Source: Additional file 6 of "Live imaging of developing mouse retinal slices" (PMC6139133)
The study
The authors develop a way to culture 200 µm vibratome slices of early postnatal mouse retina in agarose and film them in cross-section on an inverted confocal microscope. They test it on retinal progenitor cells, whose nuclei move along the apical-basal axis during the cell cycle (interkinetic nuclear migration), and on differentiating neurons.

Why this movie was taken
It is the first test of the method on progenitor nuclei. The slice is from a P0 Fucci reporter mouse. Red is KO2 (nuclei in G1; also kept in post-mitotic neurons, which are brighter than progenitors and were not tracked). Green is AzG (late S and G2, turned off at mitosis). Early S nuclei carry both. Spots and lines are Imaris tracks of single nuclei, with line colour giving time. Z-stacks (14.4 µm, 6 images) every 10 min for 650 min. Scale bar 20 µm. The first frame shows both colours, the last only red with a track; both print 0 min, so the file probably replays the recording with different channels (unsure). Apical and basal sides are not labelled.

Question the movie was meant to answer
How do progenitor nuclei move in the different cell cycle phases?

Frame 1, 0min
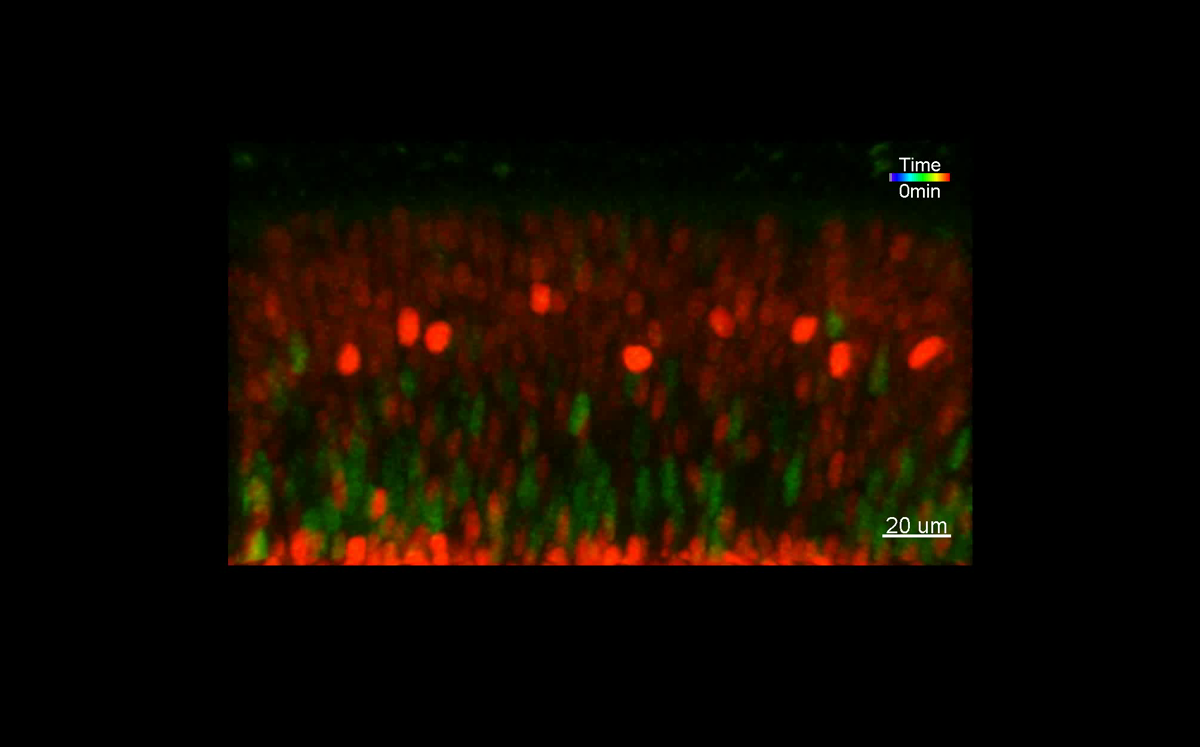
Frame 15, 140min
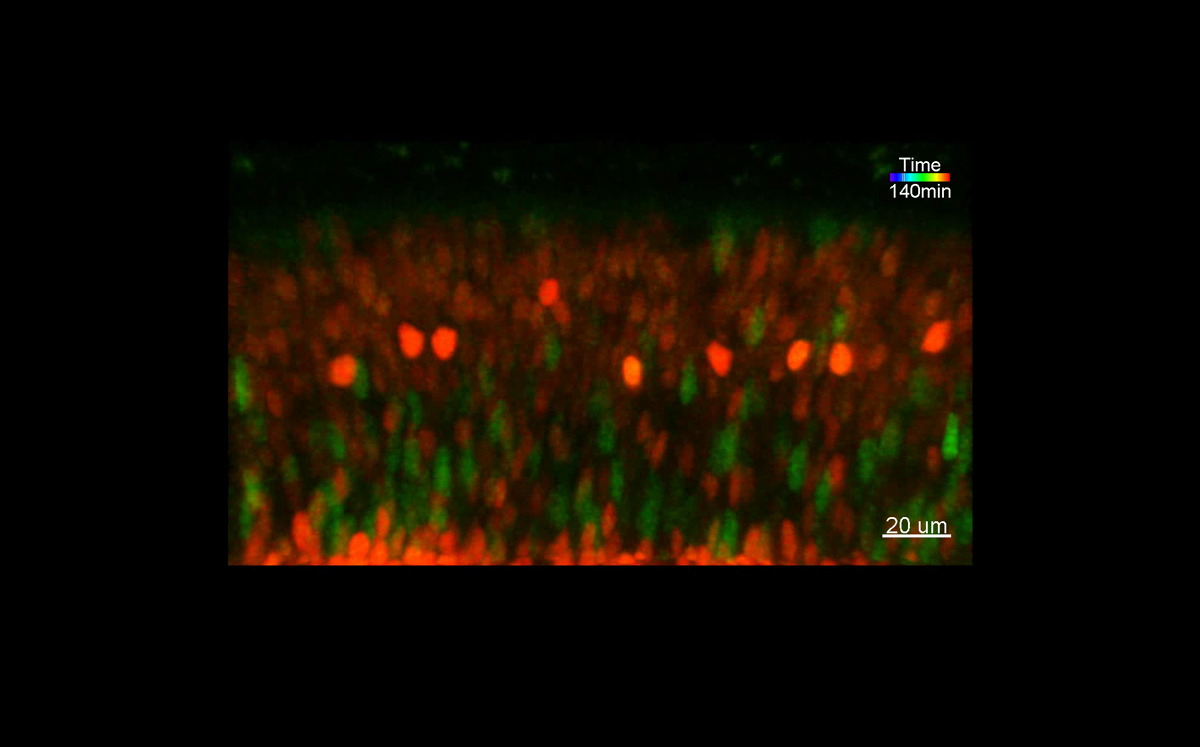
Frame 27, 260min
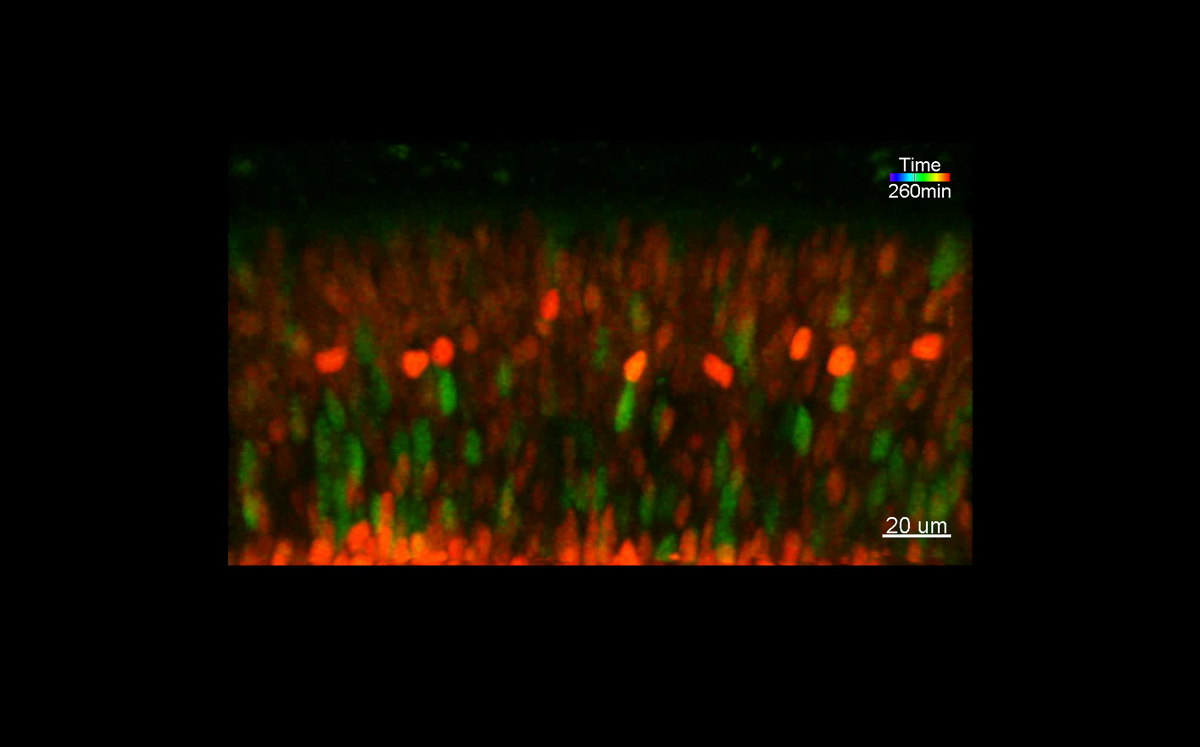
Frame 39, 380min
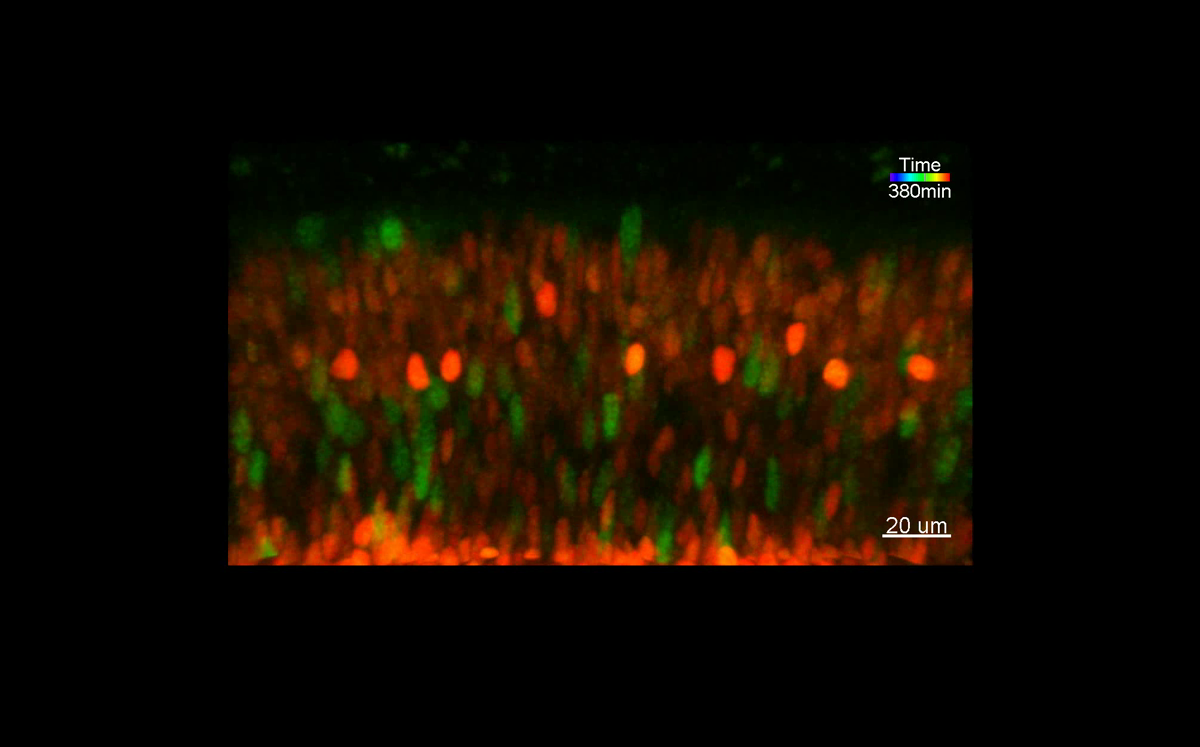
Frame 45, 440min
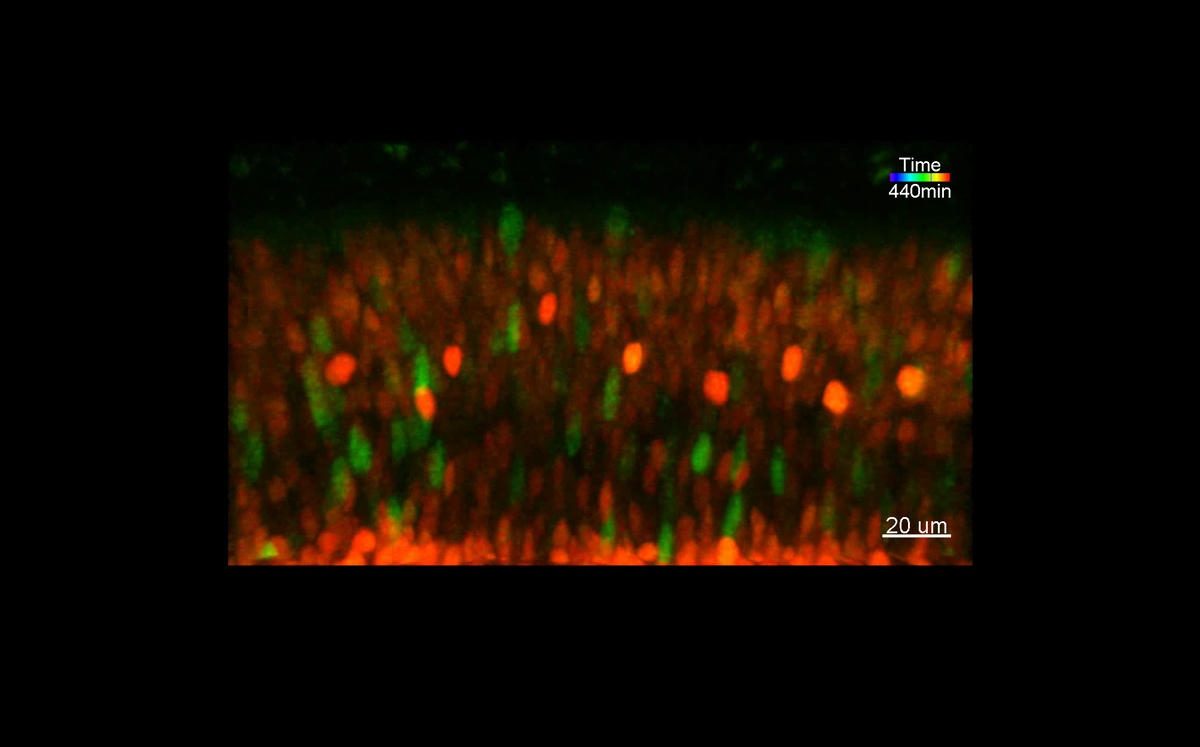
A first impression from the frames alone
The deep AzG pool drains like a single cohort, with almost no new AzG nuclei appearing. Seen: AzG nuclei crowd the deep half at 0 min, are clearly fewer by 380-440 min, and only a few remain from 540 min. Those that remain are among the brightest, and hardly any dim AzG nuclei emerge to replace them. Established: AzG comes on in S phase, so a steady-state cycling population should keep refilling this zone. Inference: near-complete drainage within one recording suggests that new S-phase entry (or AzG onset) fell early, around slicing or the start of imaging, while nuclei already in late S/G2 finished normally. If so, the slice reports G2 migration well but not a whole cycle, and the space available to G1 nuclei changes during the movie. Normal postnatal cycle exit could contribute.

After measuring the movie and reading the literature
Deep green nuclei run out in filmed retina
In one filmed slice of newborn mouse retina, the deep nuclei glowing green (copying DNA or about to divide) moved up and disappeared over eleven hours with few replacements; two other slices lost bright green nuclei less completely, and the cause was not tested.

No direct test of S-phase entry in the filmed field exists, and the paper's nearest test, EdU labelling, came out against a general loss of S phase. What follows is firm for one slice and weaker beyond it.

Progenitor nuclei in the newborn retina copy DNA deep in the neuroblastic layer, then move up to divide. If cells cycled steadily, the deep AzG pool would be refilled as fast as it empties. In Additional file 6 it is not. Deepest-quarter spots number 33 at 0 min, 29 at 300, 19 at 400, 10 at 500 and 2-6 at the end. A trailing edge moves from deep to apical, so nuclei leave rather than fade. All 8 vertical strips lose over half of their deep green area; only the loosest setting, which counts bleed-through, hides this. Debris brightness is constant and deep red does not fall, so focus loss and bleaching are poor explanations.

New AzG nuclei become rarer. A detector checked with injected onsets finds 14 in the first three hours or so and 4 in the next similar window, with recoveries of 6/12 and 8/12. Later it finds none, but recovers only 3/12, and by eye a few nuclei beside the amacrine band still brighten. Replacement is therefore reduced, not shown to stop.

The emptied zone does not turn red. Area with neither colour rises from about 0.35-0.45 to 0.84 while deep red nuclei stay at 40-52; apical red nuclei rise from 64 to 87. What fills the zone is unseen.

The other two Fucci slices give partial support. Both lose bright AzG nuclei (105 to 55; 180 to 71). But in the Cyclin D1 mutant dim AzG persists in 8 of 8 strips, and the wild-type movie itself dims. Rising onsets also continue late in both. Emptying is clear in 1 of 3 slices.

The first reader proposed an early fall in S entry. That remains plausible. Against it, 6 h of EdU after 6 h of imaging labels slices like P0 and P1 retina; by my estimate a total early stop would roughly halve that. A partial, late or local drop, a passing synchrony, or failure of S nuclei to show AzG all remain. Light, slicing and culture are untested as causes.

The paper counts no AzG nuclei over time, and its constant G2 speed cannot reveal a failing supply. Culture- and light-induced cycle delays are known (abstracts), so this is a new case of a known kind: useful mainly as a warning that file 6 is not at steady state after about five hours.

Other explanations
1. S phase goes on but new S nuclei fail to show AzG. For: EdU unchanged; zone turns colourless rather than red, whereas the paper says most MCM6+ nuclei carry a Fucci marker. Against: late starters become very bright and debris does not bleach. 0.2.
2. Temporary partial synchrony from dissection, with refilling after 650 min. For: file 6 began with 0-2 AzG spots in the apical half at threshold 10 and shows a leading and a trailing edge. Against: file 7 began with many apical AzG nuclei and still lost them (confounded). Overlaps with a temporary entry pause; the movie ends too early. 0.2.
3. Normal postnatal cycle exit. Against: P1 EdU equals P0. 0.05.
4. Focus drift, bleaching or display scaling. Against in file 6: checks. It probably contributes in file 7. 0.05 for file 6.
5. Cell death. Against: Zombie Red not raised at 16 h, pool moves apically. 0.05.
6. Regional patch: the field or the 14.4 um depth may not represent the slice. Not testable with one field; 8/8 strips argue only against a patch smaller than the field. 0.05.

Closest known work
Nearest opened: PMC6139133 (source; opened): same movies; reports unchanged EdU, unchanged G2 speed, no AzG census. Left as new: the near-complete emptying of the deep AzG pool in file 6 and its turn to colourless.
PMC3698203 (opened at passages): live tracking of H2B-GFP nuclei in postnatal mouse retinal explants; same tissue; passages seen contain no phase reporter census.
Not opened, abstracts only: PMC8915856, Fucci embryonic stem cells lose green fraction over about 24 h after feeding, attributed to G1 delay, the closest analogue but in stem cell culture; PMC12738901 and PMC10620154, light alters or prolongs mitosis in cell lines; PMC3029264, PAF arrests retinal progenitors at S/G2, a different block because here G2 exit continues.
Eight open-access title/abstract searches found no report of this depletion in retinal slices; that is a limited search.

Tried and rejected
- Line-crossing flux for a mass balance: 4 upward crossings in file 6 despite obvious migration, so it failed its check and is not used. 
- Apical track ends as a mitosis rate: 1 in file 6, same failure.
- First onset detector: no injected control and short tracks (median 11 frames). In file 6 it gave only 9 rising onsets with no clear trend (1,0,0,3,0,3,1,0,1 per hour), which does not show a decline; in files 7 and 8 rising onsets continued (10 at 420-480 min; 5 and 4 at 480-600 min). Replaced for file 6 by the detector with injected controls, but its file 7/8 result is kept as evidence against a general stop.
- Late onset count of zero: recovery only 3/12, so not used as proof of absence.
- Low-level apical green rise: bleed-through not excluded.
- Own error corrected: the 23 to 55 rise is the 90th percentile, not the upper quartile.

